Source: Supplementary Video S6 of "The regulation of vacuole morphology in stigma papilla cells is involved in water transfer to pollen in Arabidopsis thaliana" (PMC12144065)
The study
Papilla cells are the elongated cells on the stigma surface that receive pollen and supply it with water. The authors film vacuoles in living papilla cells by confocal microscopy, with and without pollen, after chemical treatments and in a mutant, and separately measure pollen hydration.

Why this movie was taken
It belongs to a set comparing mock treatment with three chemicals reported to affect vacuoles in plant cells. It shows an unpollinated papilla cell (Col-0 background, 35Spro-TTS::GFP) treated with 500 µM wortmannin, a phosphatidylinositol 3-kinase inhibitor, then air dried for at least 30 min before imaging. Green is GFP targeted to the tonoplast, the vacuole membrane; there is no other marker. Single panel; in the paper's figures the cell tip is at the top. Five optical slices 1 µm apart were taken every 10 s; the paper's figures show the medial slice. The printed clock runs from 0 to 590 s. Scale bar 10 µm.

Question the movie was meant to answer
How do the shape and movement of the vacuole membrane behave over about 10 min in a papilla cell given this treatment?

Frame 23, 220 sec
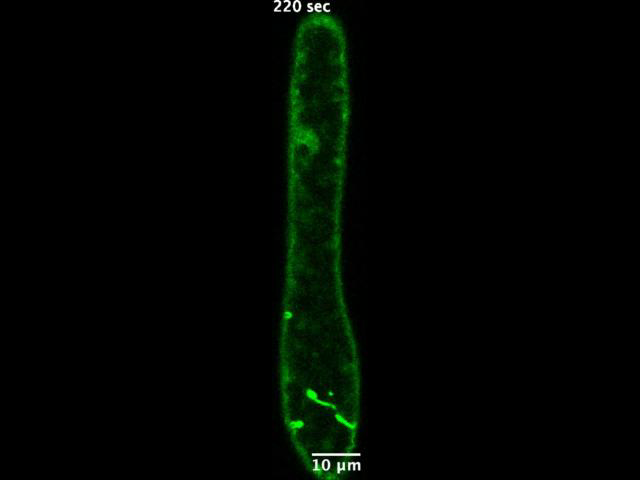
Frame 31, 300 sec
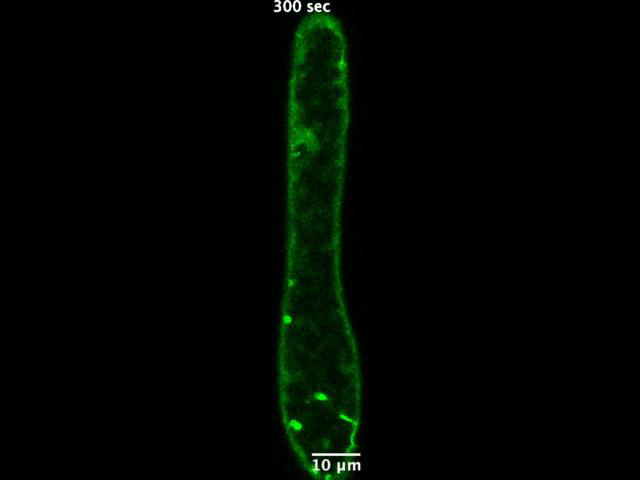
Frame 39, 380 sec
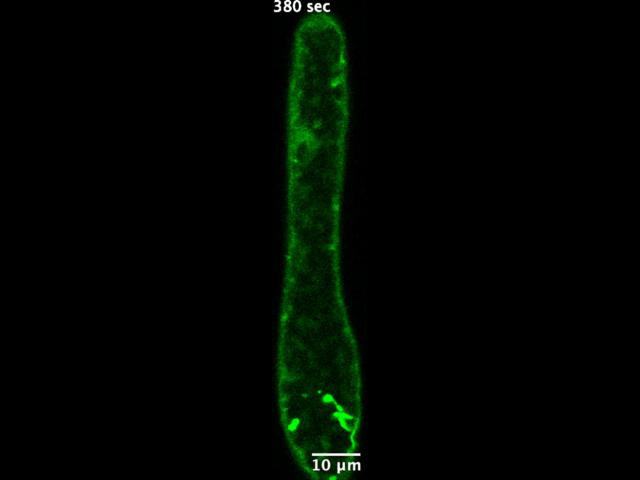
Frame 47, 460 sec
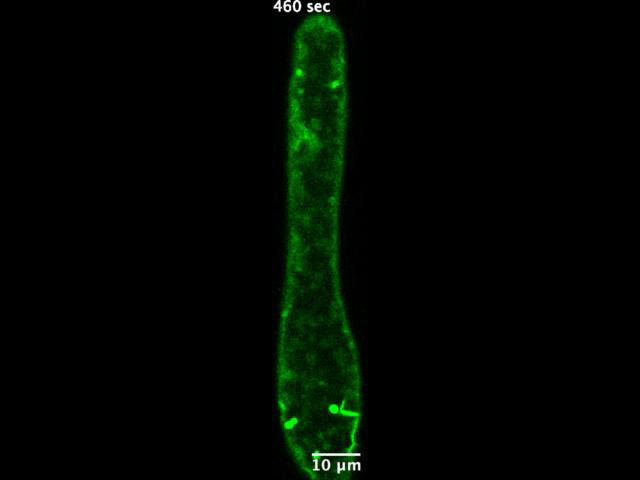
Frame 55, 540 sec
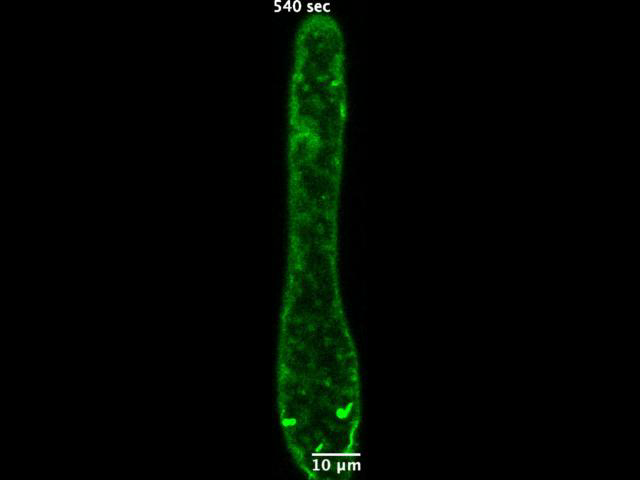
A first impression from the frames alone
The two-lobed tonoplast body appears to make a slow half-turn in one direction, with its lobes trading places. Frames: at 220-230 s the body lies across the lumen, with its hollow, ring-like lobe at the wall and its solid lobe inward. Its axis then points obliquely toward the base (250-300 s), stands upright (330-350 s), leans the other way (380-460 s) and lies across again by about 500 s. That is roughly 180 degrees in about 270 s, with no clear reversal in the sampled frames. At 470 s the hollow lobe appears to be on the lumen side. The notes describe only about 100 degrees and a pivot at the wall. Inference: a lobe swap does not fit a hinge fixed on one lobe. It suggests a body rolling or twisting on a short tether, or carried by local cytoplasmic flow. Free rotational diffusion of a 3 µm body in watery sap should reverse often. The brief upright flip at 550 s, undone by 570 s, shows that the turning is not strictly one-way.

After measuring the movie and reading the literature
A paired membrane blob slowly turns half around
In one drug-treated stigma cell, a pair of joined vacuole-membrane blobs beside the cell wall turned about half a circle in roughly 270 seconds so that its two halves swapped places, but with repeated back-steps and in a way that slow, restrained random wobbling could also produce.

Near the base of one wortmannin-treated papilla cell (1 of 1 filmed at this dose without pollen), a small tonoplast body with a ring-like and a solid lobe sits beside the left wall. The first reader thought it made a slow one-way half-turn, its lobes trading places.

What speaks against that comes first. Ten of 27 steps go backwards, seven by more than 8 degrees, with about 1 degree fitting error. About 151 of the 165 degrees fall within 80 s. Drift against no drift is not significant: p = 0.11 in the reader's window, 0.06 and 0.17 in longer ones; driftless simulations make some equally large 27-step turn 43% of the time. Flow, actin and a tether could not be measured with one colour, one slice and 10-s steps.

The half-turn and swap are nevertheless real. The solid lobe moves from the lumen side at 230 s, through below the ring at 330 s, to the wall side by 480-500 s, visible in raw enlargements. Lobe spacing stays steady, so the turn is mostly in-plane. Near-saturation means identity around 310-390 s rests on continuity.

The mechanical inference is half right. The body turns about a point near its middle, not either lobe, and keeps a constant distance from a wall that itself shifts outward. Compared with a textbook estimate for a free body in water, it turns at least thirty-fold less diffusively, so it is restrained. A short link or thin viscous cytoplasm would do; both are inferred. Weak drive remains possible: angle grows faster than linearly with time, and frames 8-55 are borderline for drift.

No strict repeat was found in five other movies. At 100 uM, one ring swings about a neighbour by some 110-130 degrees, in the opposite sense and within a changing cluster; at 10 uM an elongated basal body keeps its orientation.

The paper shows this cell once a minute (Figs 2e, 4f), calls such structures invaginations, and mentions no rotation in the text, legends or Fig. S2. The nearest paper opened, PMC4411111, already describes tonoplast bulbs of this size, brightness and mobility. What is left is one measured turn in one cell: a restrained, back-stepping half-turn whose direction may be chance.

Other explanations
1. Weak directed turning by cortical flow, actin or an untwisting stalk: about 30%. For: super-linear angular displacement, borderline drift in frames 8-55. Against: reversals, 150 of 165 deg in one 80-s burst, the 550-560 s flip and return, p = 0.11 in the reader's window. Not tested directly. 
2. A single event (one 80-s re-attachment or focus/shape step) rather than continuous turning: compatible with either of the above; favoured over 'slow steady turn' by the burst. 
3. Two vesicles orbiting or different objects crossing one slice: about 5%. Lobe separation is steady and no third object is seen; z slices are not in the file, so not fully excluded. 
4. Lobes exchange brightness instead of position: about 5%. Saturation weakens identity, but the axis itself passes through upright in steps. 
5. Drift or splice: rejected. 
6. Hinge fixed on one lobe: disfavoured.

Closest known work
Nearest opened: PMC4411111 (RBB1 and bulbs; passages opened). Bulbs are 1-10 um, multilayered, bright tonoplast structures, 'highly dynamic in the lumen' and associated with the tonoplast or strands. Same: size, brightness, mobility, attachment. Left as new: angle measured over time of one two-lobed body, a half-turn with lobe swap, in a wortmannin-treated papilla cell. 
PMC3438137 (DMP1-induced bulbs; passages opened): bulbs recognised by size, motility and intensity; no rotation in passages found. 
PMC5181587 (wortmannin, vacuole fusion, amyloplasts; passages opened): wortmannin fuses vacuoles and raises transvacuolar strands; no turning bodies in passages found. 
PMC6901504 (microautophagy in root cells; abstract listing only, not opened). 
The Saito 2002 and Uemura 2002 bulb papers cited by PMC4411111 were not opened, so prior description of turning bulbs cannot be ruled out.

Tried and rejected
Moment-based axis angle agreed in most frames but was contaminated by the wall and crop edge in frames 50-60; the wider two-Gaussian fit replaced it. That fit is unreliable in frames 5-7 (second lobe fell on wall signal), so statistics start at frame 8. Proximity alone swapped identity after frame 57; brightness was used instead. The first comparison script failed and was rerun. The sign-flip test lacks power at the observed drift, so a random-walk-plus-noise likelihood test with 120 bootstraps per window was added: still no significant drift, one window borderline. A steady slow turn is rejected as a description: 151 of 165 deg fall in one 80-s burst. Flow was not measured; z slices are not in the file.

